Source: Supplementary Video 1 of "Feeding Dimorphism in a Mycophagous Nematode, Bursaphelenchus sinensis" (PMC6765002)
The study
The authors culture a single-female line of B. sinensis, a nematode known to feed on fungi, on different fungi and media, and ask whether its adults come in more than one feeding (stylet) form and how any such forms feed. The stylet is the syringe-like feeding structure; the metacorpus is a muscular part of the pharynx behind it.

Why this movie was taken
It is part of the observation of feeding behaviour. Adult females with the alternative stylet form, from cultures on pine twigs with the fungus Ophiostoma minus, were moved to 2.0% water agar with about 30 mixed-stage Acrobeloides sp., a bacterial-feeding nematode that the authors offer as standard food to predatory nematodes. A cover slip was placed on top and the plate checked occasionally for one hour; behaviour of interest was recorded by light microscopy with a digital camera. Single panel, no fluorescent marker, no printed labels. Frame interval, playback speed and scale are not stated.

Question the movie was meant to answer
How does a female of this form behave towards the other nematode, and what do her head, stylet and metacorpus do during contact?

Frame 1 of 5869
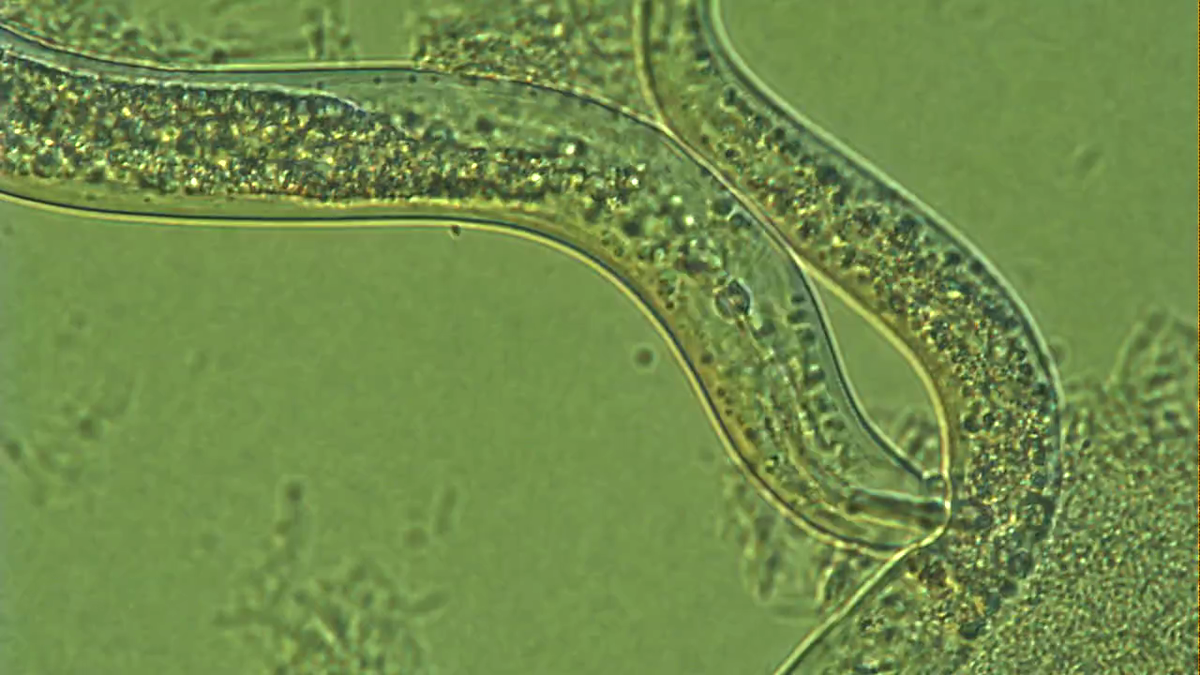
The animals are two nematodes: a *Bursaphelenchus sinensis* female of the alternative stylet form, and a worm that is presumably one of the *Acrobeloides* offered to her. In related stylet-bearing nematodes, protractor muscles drive the hollow stylet through a wall, retractors pull it back, and gland secretions can pass out through its lumen. The muscular metacorpus then pumps by opening its valved lumen, drawing fluid food back to the intestine. A fungal feeder normally uses this machinery on hyphae; the experiment asks whether this form turns it on another animal, whose pressurised body is enclosed by a tough, flexible cuticle.

Contact has already been made. The female's lips press squarely against the other worm's flank, where its cuticle makes a sharp bend around her head, suggesting that she is pushing into it or holding it. A stout, dark-walled stylet lies at her mouth, aimed at the contact; dark material continues just beyond, but one still cannot show whether the cuticle is pierced. The rounded refractile structure farther back along her pharynx is probably the metacorpus or its valve, and its pumping cannot be judged yet. The other worm's granular contents still fill its body beside her head, with no obvious collapse or leakage.

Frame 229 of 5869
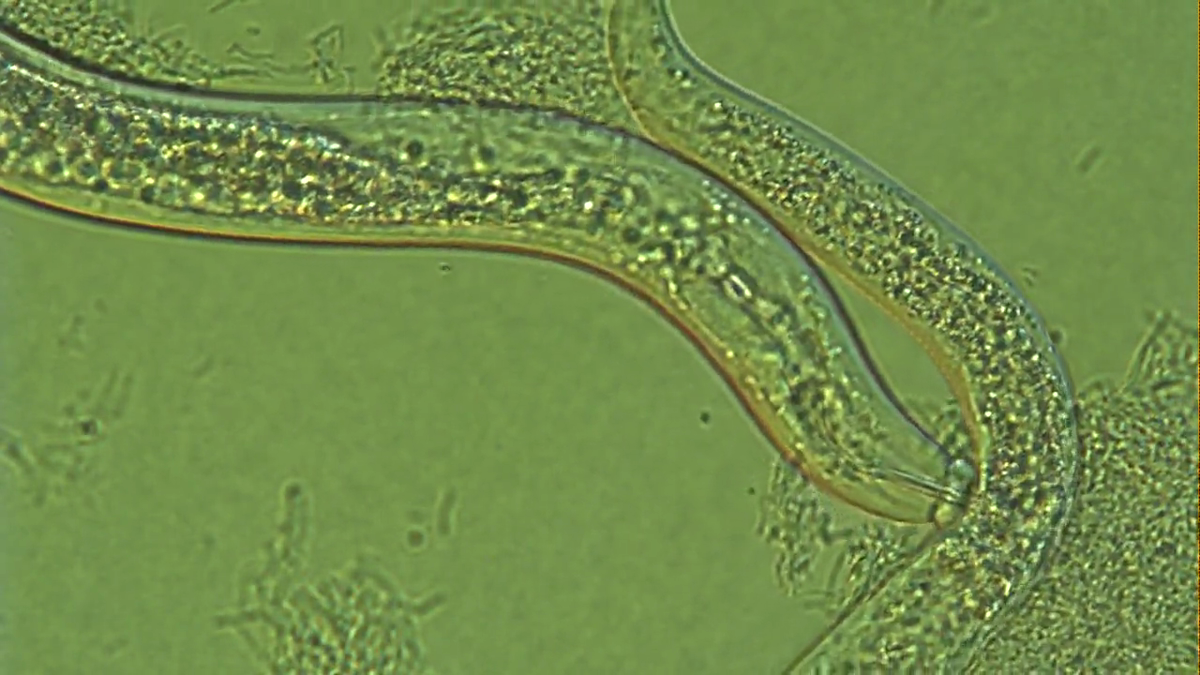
The female slides forward and then works her head around one patch of the other worm's flank. Early on her trunk advances by more than half a stylet length and the other worm shifts with her, so body-wall muscles are driving her mouth into it. Her neck then swings, straightens so that the stylet points more nearly along it, and bends back, while her lips remain at the contact; adhesion or an inserted stylet could explain the hold, but neither is proven.

Two rounded swellings at her front end, probably her lips in profile, now flank the end of a slender stylet with a pale core. The stoutness I noted earlier was largely a focus effect, and the dark material beyond the mouth is not confirmed. No clear protraction or retraction emerges.

The metacorpal valve does act. It twice opens from an oval to a rounder body with inner structure and is slim again within about ten frames, while the tissue beside it keeps the same focus. That fits brief contractions of the dilator muscles, which would draw fluid back along the duct, though what fluid is unknown. The other worm stays full, with no visible escape attempt or leak; whether it is subdued or simply inactive is unknown.

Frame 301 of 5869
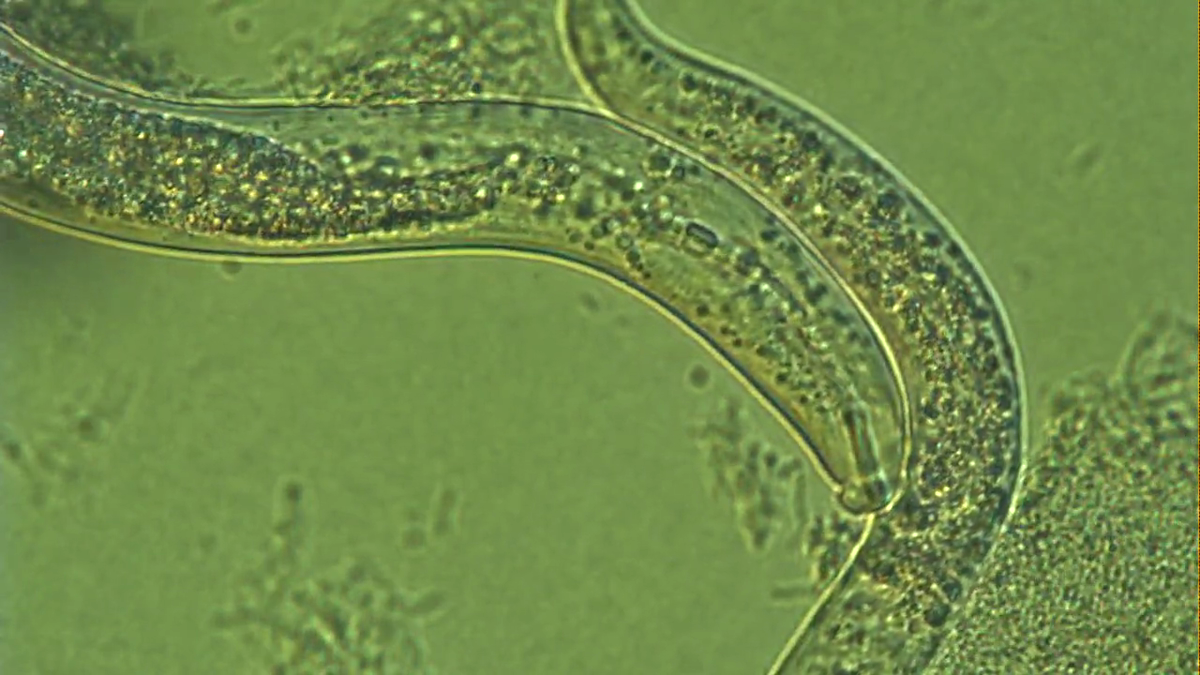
The female now bends her head round to lie along the other worm's flank, and the contact moves with her. Her neck curves until the gap between the two bodies closes and her stylet swings from pointing across the other worm to pointing more nearly along its length. Meanwhile her lips, the wall they touch and the adjoining stretch of that worm shift together toward her side, while debris farther away stays in place. Such coupled movement strengthens the case for a real attachment, probably by an inserted stylet tip or adhesive lips, with her body-wall muscles tugging on the wall. The other worm could instead be bending and carrying her head, because it too is displaced.

The stylet base stays close behind the lips, with no clear thrust or withdrawal. The probable metacorpal valve looks more sharply boxed, but focus changed as well, so this is not evidence of pumping. The other worm remains full, without visible leakage, thrashing or collapse, so feeding is still unproven.

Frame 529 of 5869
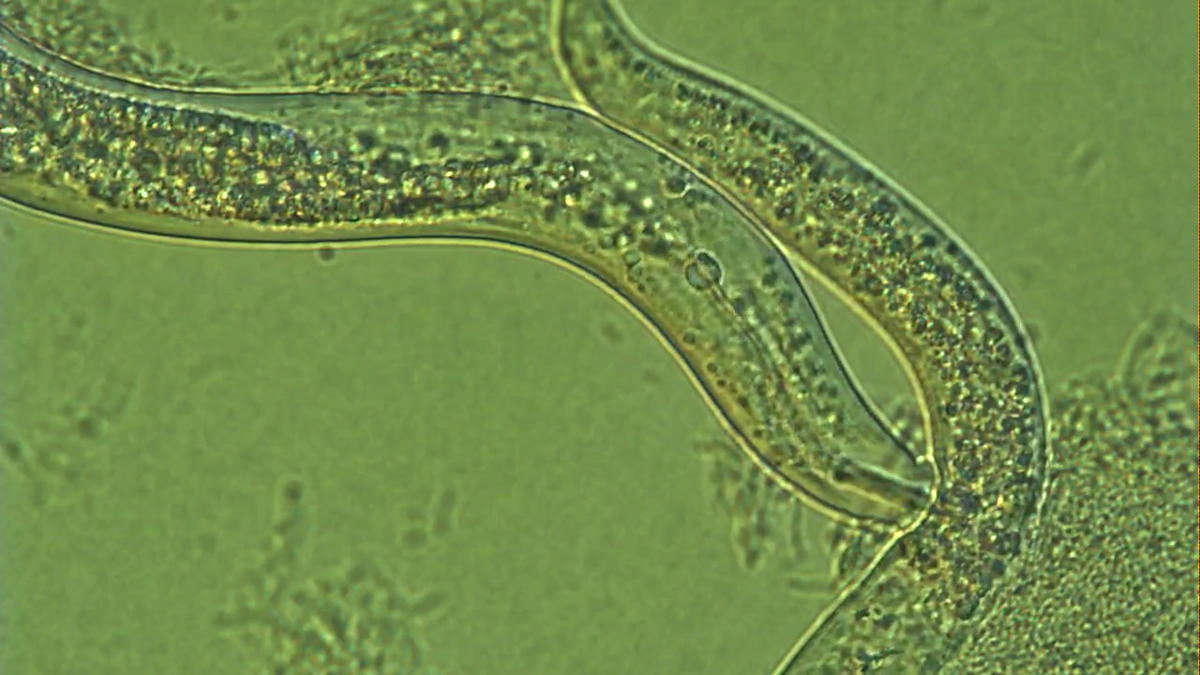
The female reverses her last bend and presses her head squarely into the other worm's flank while keeping her hold. Her neck straightens and then kinks just behind the head, reopening the gap between the bodies and turning the stylet to point across the worm. Most of this happens early; afterward she rocks only slightly, as if bracing for a thrust. The gripped wall moves outward with her lips, again consistent with attachment. Her stylet reaches that wall, and thin dark lines briefly appear to continue beyond it. They could be an inserted tip, but also the prey's overlying granules, and they are not clear at the end.

A fine duct now runs from behind the stylet to the refractile body, strengthening its identification as the metacorpal valve. The valve stays a narrow oval through most of the interval, then snaps round within about eight frames at the end, while the duct and the cells beside it look the same. Refocusing would have changed those too, so its dilator muscles have probably just opened the lumen, one stroke of the metacorpal pump. One stroke shows neither a rhythm nor what is being moved. The other worm remains full and does not struggle visibly.

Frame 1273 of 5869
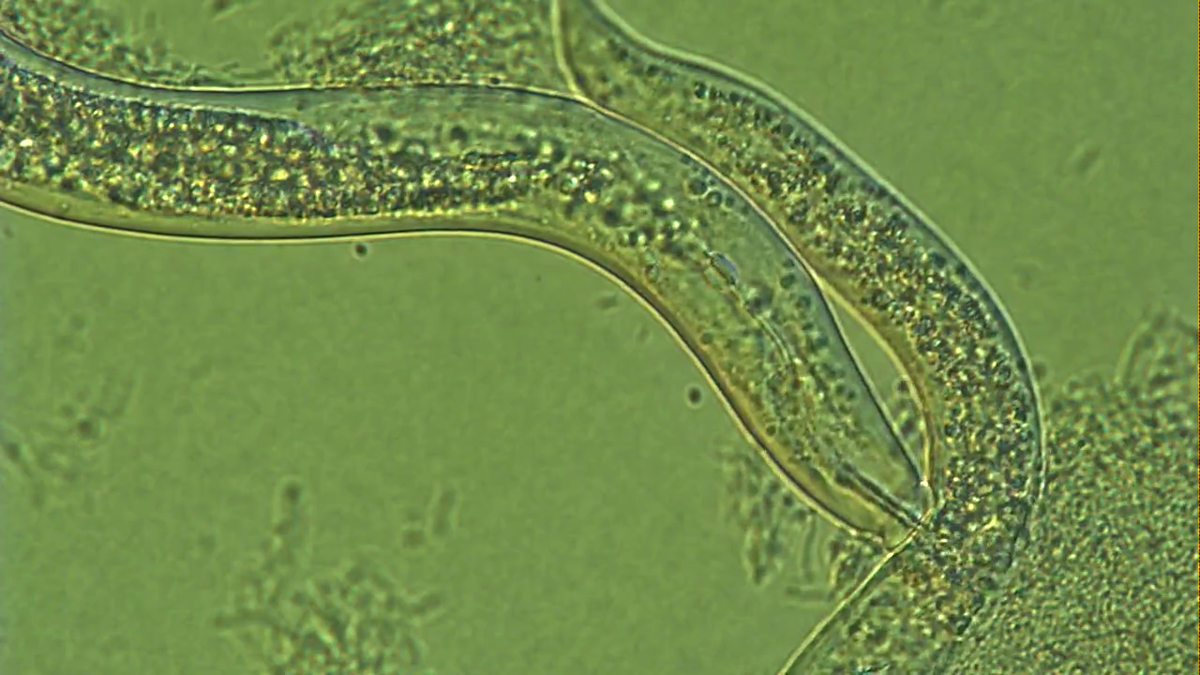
The female keeps her lips on the same stretch of the other worm's flank, rocks her head back and forth about it, and pumps her metacorpus while she does so. Her stylet swings repeatedly between pointing across the worm and lying more nearly in line with her neck, ending in line. The steady bracing I suggested earlier therefore gave way to repeated changes of angle. Alternating contractions of her body-wall muscles probably drive this, working the tip against tough cuticle or moving a tip already lodged there.

The metacorpal valve opens from a slim oval into a round body with inner structure at least eleven times, and each time it is slim again within about twenty frames. The duct and the cells beside it keep their focus, and the openings come in different neck postures, so neither focus nor rotation explains them. Dilator muscles are evidently opening the valve, at irregular intervals from about 20 to more than 100 frames. In related nematodes this stroke draws fluid through the stylet, so she is probably trying to feed. Her stylet keeps nearly the same visible length behind the lips, so no large thrust is evident. The other worm remains full, without obvious struggle or leakage, so any withdrawal of its contents is still too small to see.

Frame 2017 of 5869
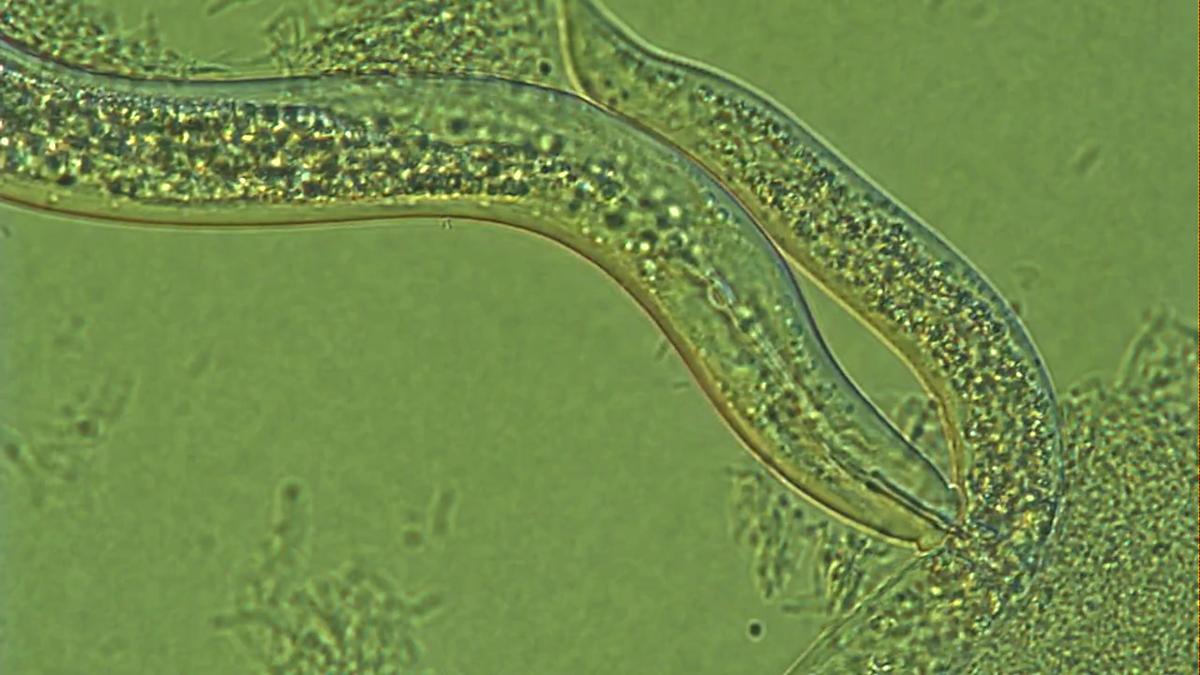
The female goes on rocking and pumping through the first two-thirds of the interval, then stops both and settles into a steady forward push. Her stylet swings across the other worm and back several times. After about frame 1780 the swings die away, her neck straightens behind the stylet, and her lips come to rest farther toward the other worm's far side, whose outer wall bulges outward too. Her body-wall muscles and pressurised body probably supply this push, though bending by the other worm could contribute.

The metacorpal valve opens round at least eight more times up to about frame 1750, closing again within about twenty frames each time, and then stays oval to the end. Pumping and head work therefore stop at about the same time, as if she switched from active probing or drinking to bracing, secreting or rest; the pictures do not say which.

The wall at her lips loses its crisp line, and dark streaks lie just beyond the stylet. An inserted tip would fit, but overlapping granules and softer focus there keep penetration uncertain. The stylet travels with the head, without a distinct independent thrust. The other worm still looks full and shows no thrashing.

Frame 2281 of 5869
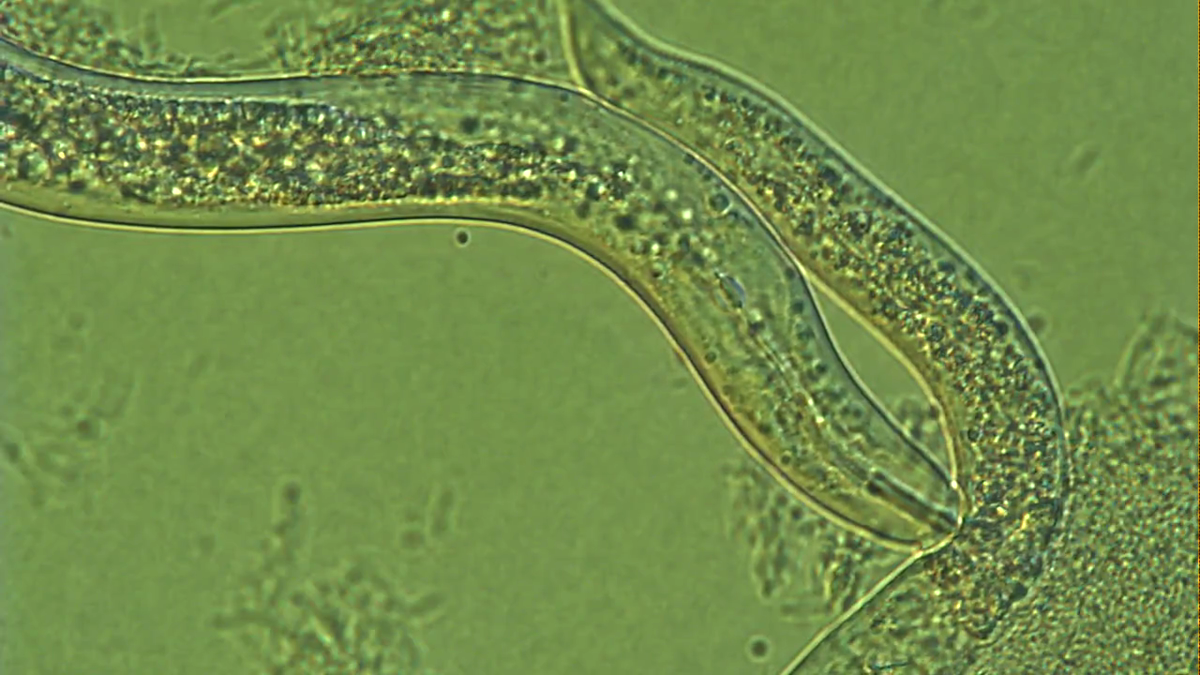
The female holds still against the other worm, lips pressed into its flank with neck curve and contact point unchanged. Sustained tone in her body-wall muscles probably keeps the head braced; this could accompany secretion through the stylet or simply a pause, and nothing visible separates these.

A focus shift early in the interval brings the other worm's cuticle into sharp view, and it follows her lips as a nearly unbroken line. The loss of a crisp wall I noted earlier was therefore mostly optical and should not count toward penetration, although a fine puncture could lie in another plane. Her stylet base looks slightly nearer the lips, but only across that same shift; it then stays put, and the stylet keeps its angle to within about two degrees, so no thrust is shown.

The metacorpal valve keeps its closed oval in every view sampled here, apart from the change in contrast at the refocus. Earlier, while she was rocking, the same sampling caught it open about once in every ten views, so its silence now is probably real: she has stopped pumping, or nearly so. That makes suction of food unlikely during this hold. The other worm remains full and motionless.

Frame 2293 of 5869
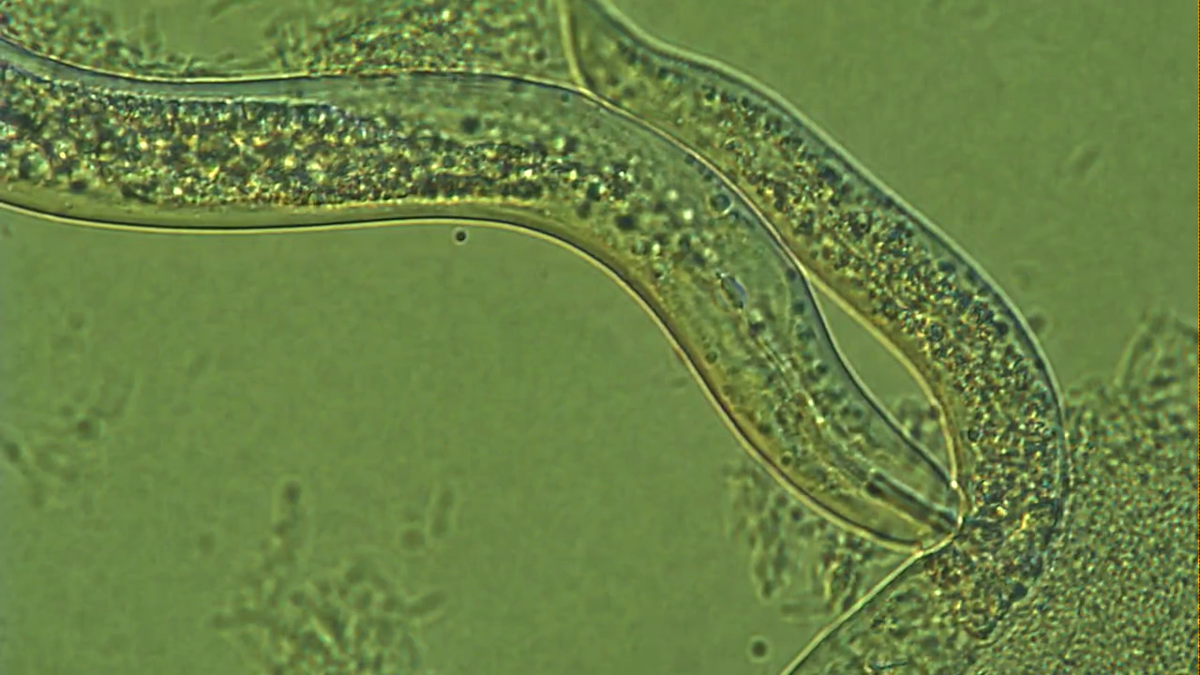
The female continues her still hold, and neither worm visibly changes over this very short interval. Her lips stay on the same point of the other worm's flank, with the neck curve, stylet position and slim outline of the metacorpal valve all unchanged. The slight overall change in brightness is from the illumination or camera, not the animals.

The granules in her mid-body also keep their arrangement, so no wave of body-wall contraction or surge of swallowed material is passing through. That is weak evidence against feeding, because most of these granules are probably storage droplets inside intestinal cells, which need not move when fluid enters the gut lumen. The other worm's contents are equally still and its flank remains full. The hold therefore continues without detectable suction, and slow ingestion, secretion and a simple pause all remain possible.

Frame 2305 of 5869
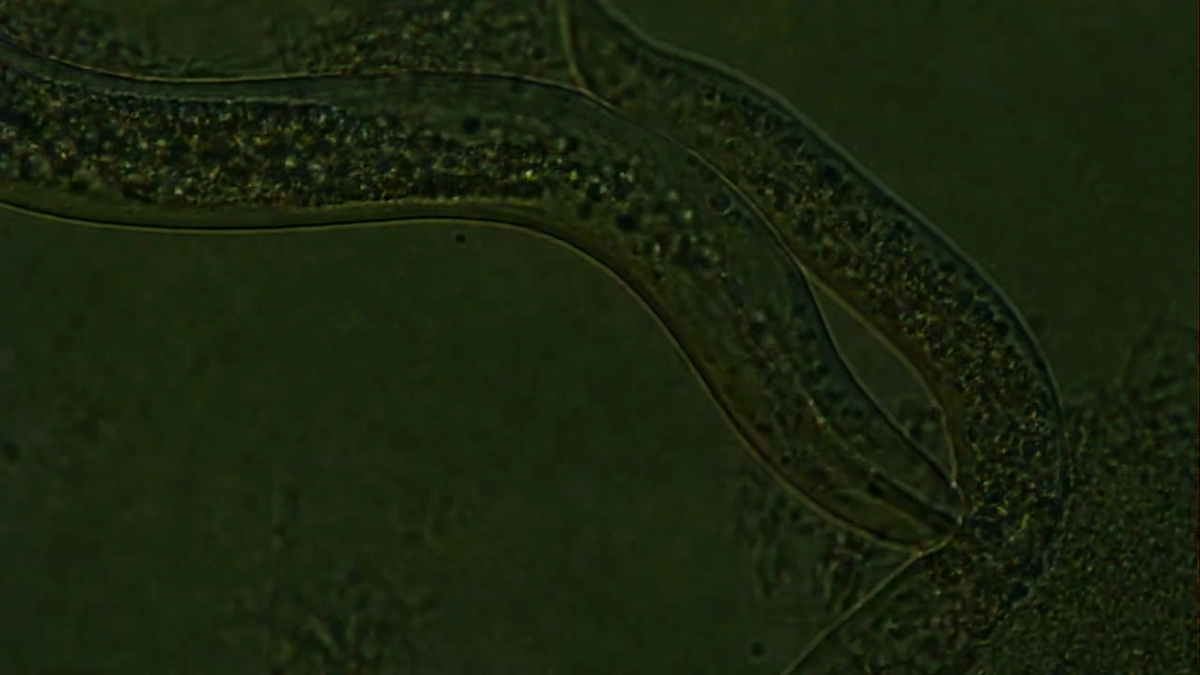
Neither worm visibly changes: the female keeps her lips on the same point of the other worm's flank, with the same neck curve and her stylet base in the same place behind the mouth. The scene darkens evenly across animals and empty agar alike, so the illumination or exposure has changed rather than the worms; the slight brightness change in the last interval was probably its start. The metacorpal valve nearly disappears as contrast falls, which says nothing about whether its lumen has closed.

The other worm keeps its full outline and granular contents to the last visible moment. The female has now gone from repeated head rocking with metacorpal pumping to a long, firm hold without detected pumping. Such a switch would fit a change from drinking or probing to secreting or resting, but nothing here distinguishes these, and no loss of prey contents has accompanied either phase.

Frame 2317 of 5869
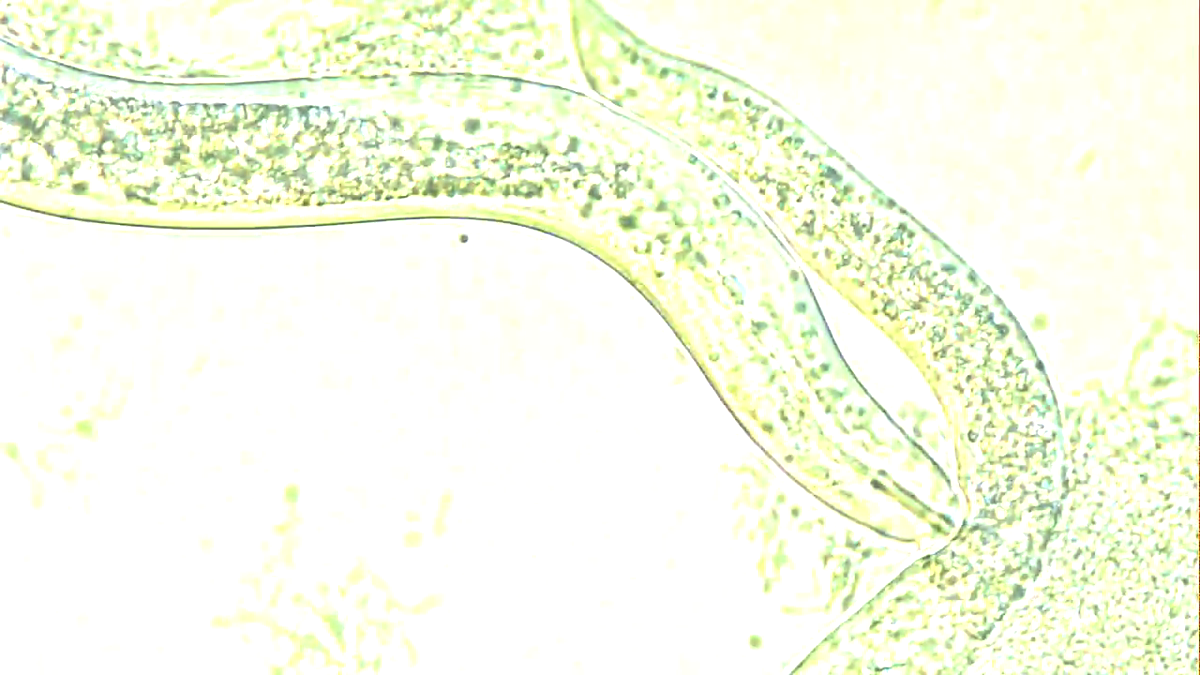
Neither worm visibly changes: the female keeps her lips on the same point of the other worm's flank, with almost the same neck curve and no new bend behind the head. The sudden brightening is an exposure or lamp change, and bodies, granules and debris all carry over, so nothing suggests a long gap here.

The bright light does bring out her stylet as a straight, dark rod with a thicker base, reaching from the front of the pharynx to the lips. Its base stays about as far behind the mouth, so protractor muscles have not visibly thrust it. No shaft can be followed beyond the wall, and granules there would hide a fine tip.

The metacorpal valve is washed out, so its state cannot be judged. The other worm stays full, with no collapse, leakage or struggle, so the hold continues without evidence of ingestion.

